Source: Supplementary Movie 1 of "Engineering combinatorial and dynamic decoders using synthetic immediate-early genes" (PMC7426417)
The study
The authors build synthetic immediate-early genes (SynIEGs), Erk-pathway target genes assembled from chosen regulatory parts, put them into mouse NIH3T3 fibroblasts, and follow their transcription and translation in live cells.

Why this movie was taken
It is part of testing how SynIEGs are transcribed after stimulation. The clonal cells carry the fos-btg2 SynIEG (FOS 5' regulatory sequence, YFP with 24 MS2 RNA stem-loops, BTG2 3' UTR), inserted at multiple random genomic sites by PiggyBAC transposase. Only the MCP-mCherry channel is shown, in greyscale. MCP is a fluorescent protein that binds MS2 loops, so active transcription of the SynIEG can be seen as a bright nuclear spot. Cells are kept in serum-free medium for some hours, then stimulated with serum (10% per the methods); the exact moment of addition relative to the printed clock is not stated. Single panel, spinning-disk confocal, maximum projection of a z-stack (0.7 µm steps), one frame every 3 min, printed clock 0 to 96 min. Scale bar 18 µm.

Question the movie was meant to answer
Does the MCP-mCherry signal in the nucleus change after serum stimulation, and if so where, when and for how long?

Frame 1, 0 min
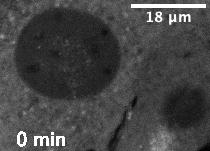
These serum-starved NIH3T3 fibroblasts are poised to switch on an immediate-early gene, with the fos-btg2 SynIEG apparently silent or nearly so. Serum growth factors normally act through receptors, Ras and Erk; Erk phosphorylates ternary complex factors that sit with SRF on the FOS regulatory sequence, so transcription can begin within minutes without new protein synthesis. As polymerases cross the MS2 repeats, each nascent RNA displays 24 stem-loops that MCP-mCherry binds. Several RNAs tethered to one active locus should therefore gather enough protein to make a bright nuclear spot, and because PiggyBAC inserted the gene at several sites, one nucleus could light up in several places. The experiment asks whether, where and for how long these sites fire.

For now, MCP-mCherry is mostly cytoplasmic and both nuclei are depleted of it: the large one fully in view, about 25 µm across, and a smaller, less sharply outlined one in what is probably a neighbouring cell. Darker patches inside the large nucleus are probably nucleoli or dense chromatin that exclude the protein. The nucleus holds only faint specks, one slightly sharper; these could be weak basal transcription, single RNAs, or cytoplasmic signal projected from above or below. No strong transcription site is present.

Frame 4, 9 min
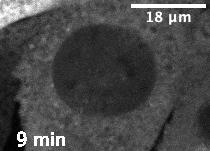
The SynIEG stays essentially silent through 9 min: no strong MCP-mCherry spot forms, and the protein remains mostly cytoplasmic. At least two weak nuclear specks hold their places relative to the nucleus from 0 to 3 min, then are lost by 6 min, leaving only a barely visible one on the other side of the nucleus at 9 min. That shared position makes projected cytoplasmic signal less likely for those two and fits a few RNAs at weakly active loci in a leaky burst, although a small focus change could also hide them.

The silence means either that serum has not yet been added or that the cell is still in the lag while Erk activity builds, promoters load polymerase and the MS2 repeats are transcribed; the clock cannot separate these. Nucleus, cell borders and neighbouring nucleus shift together, so most of this motion is probably stage drift rather than migration. A neighbour coming into view contains much more MCP-mCherry, so brightness should be compared within a cell.

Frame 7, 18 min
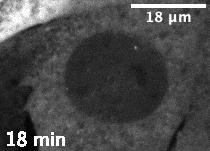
The SynIEG has probably begun firing at one locus. A compact MCP-mCherry spot is absent at 12 min, faint at 15 min and clearly brighter at 18 min, keeping the same place relative to the nuclear rim and the dark, probably nucleolar patch. A freely diffusing RNA would be unlikely to stay put for 3 min, so this fits nascent transcripts tethered to chromatin. The brightening suggests that polymerases are entering faster than finished RNAs leave, although a focus change could contribute.

Elongating across a reporter of a few kilobases usually takes only minutes, so if serum arrived near time zero, most of the lag probably lay in Erk signalling and initiation. For comparison, most sites of the serum-induced Egr1 gene in mouse fibroblasts appear within 15 min of serum (PMC13197786). A spontaneous burst remains possible from a single site.

A much fainter speck just inside the opposite rim, new at 18 min, could be a second, weak site. No other insertion is detectably active. Specks in the cytoplasm beside the nucleus, already present at 9 min, are not transcription sites.

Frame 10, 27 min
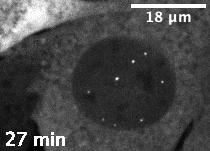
The SynIEG is now firing at many insertions in the same nucleus: one clear MCP-mCherry spot at 18 min has become eight by 27 min. This near-synchronous start fits a shared signal, probably serum-driven Erk activity, and makes a lone spontaneous burst unlikely.

Each locus still follows its own course. The brightest, near the nuclear centre, appears at 21 min and strengthens through 27 min, as does its neighbour toward the rim, so nascent RNAs are probably accumulating there. The first site dims at 21 and 24 min, then recovers. The opposite-rim site, a faint speck at 18 min, flashes brightly at 21 min and is gone at 24, while one near the dark patch lasts from 21 to 24 min. Four of the eight emerge only at 27 min. Such asynchrony suggests promoter bursting shaped by local chromatin, though depth changes could hide weak sites.

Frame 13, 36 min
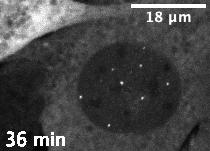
The SynIEG response is holding steady in total while the set of firing loci turns over. The nucleus carries eight MCP-mCherry spots at both 27 and 36 min, but only four are the same loci. Four of the 27 min sites fade out by 36 min, and four others are lit. Two of these occupy the places of earlier bursts: the deep interior site near the dark patch, which fired at 21 to 24 min, returns at 33 after about 6 min of silence, and the opposite-rim site that flashed at 21 min returns strongly at 36. The other two, an interior site first weak at 30 min and a faint one at the rim at 36, are new. That makes about twelve insertions so far, if each position is a separate locus.

Erk input therefore probably persists while each promoter bursts, pauses and re-fires on its own. A spot lost within 3–6 min fits initiation stopping and the last RNAs being released, though rim sites could slip out of the imaged depth. The central locus stays bright throughout, so polymerases must keep loading there; its neighbour peaks and then dims by 36 min. A lower-rim site weakens at 33 min, then rebounds. New bright spots argue against bleaching as the cause of the losses.

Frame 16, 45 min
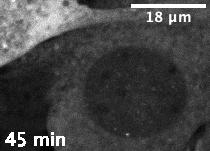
SynIEG firing collapses across the nucleus. Eight MCP-mCherry sites at 36 min are still about as many at 39 and 42 min, but their summed brightness falls by roughly a quarter and then by nearly half. By 45 min only one clear site, at the lower rim, and a very weak neighbour stand out. The central locus dims at 39 min, is barely visible at 42 and is then lost, as expected if initiation stops and the last polymerases release their RNAs within minutes.

The decline is uneven. At 42 min, one weak interior site re-fires strongly and another flares about 1 µm from a fading one, yet both are gone 3 min later. The surviving rim site is itself re-firing: it was active from 21 to 27 min, silent from 30 to 36, then on again from 39 to 45, so some promoters could still start new bursts.

Losses shared by most loci suggest a common off signal rather than independent bursting alone. FOS transcription is rapidly induced and then reset after serum in human fibroblasts (PMC4920201), through mechanisms that may include falling Erk and TCF activity or newly made repressors; none is measured here. Cytoplasmic MCP-mCherry barely changes from 36 to 45 min, and the nuclear edge and dark patches are about as sharp at 45 as at 42, so neither bleaching nor a focus shift readily explains the final drop.

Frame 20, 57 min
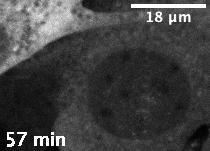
The SynIEG response tails off through a last scatter of bursts, reaching near silence by 57 min. The 45 min low is not final, and what follows comes from insertions already used: each late site falls on the place of an earlier one. At 48 min the interior site that flared at 42 lights up again, the very first locus near the rim returns weakly, and the lower-rim site stays bright. The interior site dims at 51 min and is lost by 54. A locus beside a dark, probably nucleolar patch, last active at 27 to 30 min, is weak at 48, peaks at 51, is fading at 54 and gone at 57. At 51 min the deep interior site returns faintly, and at 54 the upper-rim site seen at 36 to 39 min flashes once. The lower-rim site declines to a barely visible speck.

These brief, staggered pulses suggest that promoters can still initiate but no longer sustain loading, probably because activating input is falling or repression is rising; neither is measured. Cytoplasmic MCP-mCherry persists, so reporter supply is unlikely to be limiting. The nuclear edge and dark patches are about as sharp at 57 min as at 54, so the quiet is unlikely to be lost focus. The diffuse, grainy signal over the nuclear centre lacks a compact spot and is probably cytoplasm caught in the projection.

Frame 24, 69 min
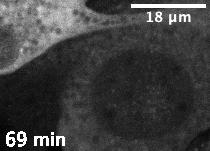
The SynIEG now stays off. From 60 to 69 min no nuclear site builds into a clear, lasting MCP-mCherry spot, and the lower-rim speck left at 57 min does not recover. The nucleus-wide lull at 45 min was broken within 3 min, and single loci often re-fired after 6–15 min, so four quiet frames across a dozen or so candidate loci suggest that initiation has fallen everywhere. The main response therefore lasted about 40 min, from roughly 15 to 54 min. Lost Erk/TCF input or newly made repressors could explain this; the movie cannot separate them.

The nuclear edge and dark patches are well defined at 60 min with no strong site, so lost focus does not explain the start of the quiet, though both soften by 69 min and weak sites could be missed then. Fine grains over the nuclear centre persist without forming a stable focus: probably projected cytoplasm, possibly released RNAs. One slightly stronger grain at 60 min lies about 1 µm from the deep interior locus, but is lost by 63. The neighbour's persistent bright speck sits beside its nucleus, so it is probably not a transcription site.

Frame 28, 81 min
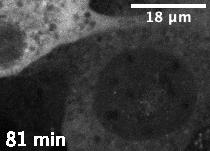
The SynIEG stays largely off, with one weak locus and one brief rim flash. A tiny MCP-mCherry spot appears at 75 min and holds nearly constant brightness through 78 and 81 min, fixed relative to the dark, probably nucleolar patches. Such stability fits one or a few nascent RNAs tethered to chromatin better than a diffusing transcript. It lies within about 0.5 µm of the sharpest speck present at 0 to 3 min, a place where nothing clear fired during the main response. So this may be a leaky insertion that induction barely reaches, or a small nuclear body that holds MCP-mCherry without transcription.

A brighter spot flashes at the upper nuclear rim at 72 min and is nearly gone by 75. It matches the rim site that fired at 36 to 39 and again at 54 min, so a short re-firing is more likely than a cytoplasmic particle passing by. Neither event approaches the strong multi-site firing of 27 to 36 min, so this looks like residual, locus-specific activity rather than a second shared wave.

The nuclear edge and dark patches are again well defined at 78 and 81 min, making focus loss an unlikely explanation for the quiet. The central grains still form no stable focus.

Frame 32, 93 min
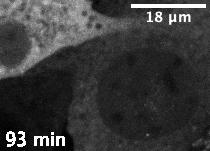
The SynIEG stays mostly off, with transcription now limited to isolated, brief events. The weak interior spot of 75 to 81 min is lost by 84 min and does not return, so it was a short pulse rather than a lasting restart. The nucleus then shows no clear MCP-mCherry spot through 90 min, although its edge and dark patches stay well defined, which makes focus loss an unlikely reason for the quiet.

At 93 min one compact spot appears just inside the lower nuclear rim, with no clear precursor at 90 min. The nucleus has slowly turned by about 15° since 21 to 33 min, as its dark patches show; once that turn is allowed for, the spot falls on the rim site that fired at 21 to 27 and 39 to 54 min. A promoter there has probably initiated a new burst after more than 30 min of silence, loading polymerases within about 3 min. With only one frame, a particle overlying the nuclear edge cannot be fully excluded.

A lone site suggests that at least one promoter can still fire, without the shared drive that lit eight loci at 27 min.

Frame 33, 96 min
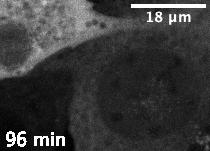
The SynIEG ends the movie with no detectable firing: the MCP-mCherry spot just inside the lower nuclear rim at 93 min is gone at 96 min, and no other locus has replaced it. Its place matches a locus that fired repeatedly, so it was probably a real burst that loaded and released its RNAs in under 6 min. The nuclear edge and dark patches are somewhat softer now, however, so a focus shift could hide a weak remnant. The central grains remain diffuse, again without a compact focus.

Over the whole movie, transcription starts near 15 min, recruits many loci by 27 min, and largely ends by 54 min, with only rare, brief events after that. Cytoplasmic MCP-mCherry has dimmed by roughly 40%, as has the neighbouring cell's from its peak, which fits gradual bleaching. But it fell only about a tenth from 36 to 57 min, while firing collapsed, so reporter loss is an unlikely cause of the shutdown. The pattern fits a transient immediate-early response, probably limited by declining Erk/TCF input or induced repression, neither of which is measured here.

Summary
Serum growth factors normally activate Erk, which acts through TCF and SRF at FOS regulatory sequence. When the fos-btg2 SynIEG is transcribed, nascent RNAs tethered to a locus gather MCP-mCherry into a nuclear spot, so brightness reflects the balance between polymerase loading and RNA release.

In the one nucleus followed, only weak specks appear through 12 min. A first site emerges at 15 min and strengthens by 18 min; eight sites are visible at 27 min and again at 36 min, but only four are the same. About twelve loci fire in all, and at least seven fire more than once. The insertions thus seem to share an activating input while each promoter bursts on its own. Sites dim from 39 min and most are lost between 42 and 45 min, leaving one clear and one very weak. Bursts at 48–54 min come from loci used before, then near silence from 57 min is broken by a rim flash at 72 min, a weak spot at 75–81 min and a one-frame spot at 93 min on a repeatedly active rim locus. The late quiet fits lost Erk/TCF input or induced repression, neither measured here.

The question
Yes: MCP-mCherry gathers into discrete spots at eight or so nuclear sites at once, including the interior and rim, rather than rising across the nucleus. The response runs from about 15 to 54 min, strongest around 27–36 min, while unbroken firing at one site lasts from one frame (3 min) to about 20 min. Frames at 0, 27, 45 and 96 min show the rise and fall. For comparison, transcription sites of the serum-induced Egr1 gene in mouse fibroblasts peak 15–30 min after serum and then decline (PMC13197786).

The movie answers where and when on its own clock clearly, but the link to serum only partly. Serum timing is not stated, there is no unstimulated control, and one nucleus is followed. Cytoplasmic signal dims by roughly 40% by 96 min, so bleaching could hide weak late sites, although it fell little while firing collapsed.

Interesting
1. Insertions differ in pattern: the central locus fires in one stretch from 21 to about 42 min, while others switch off and re-fire after gaps from about 6 min to over 30 min. Local chromatin may set this. The difference is clear; the cause is a guess. Tag individual insertions, map them, and stimulate repeatedly to see whether each keeps its pattern.

2. Bursts at 48–54 min follow the 45 min low at places that fired earlier, so the same promoters remain able to fire as the shared response declines. I am fairly sure, because nuclear edge and dark patches are as sharp at 45 as at 42 min. Image an Erk biosensor with MCP, and add a MEK inhibitor at 40 min or block protein synthesis to test induced repressors.

3. Fine grains over the nuclear centre are visible at 0, 81 and 96 min but weak at 6–27 min, when the small dark patches are also mostly faint. Overlying cytoplasm entering the projected depth is most likely; released RNAs seem less so, because grains precede firing. My confidence is moderate. Inspect single z-planes with a nuclear-envelope marker, and use single-molecule FISH against YFP.

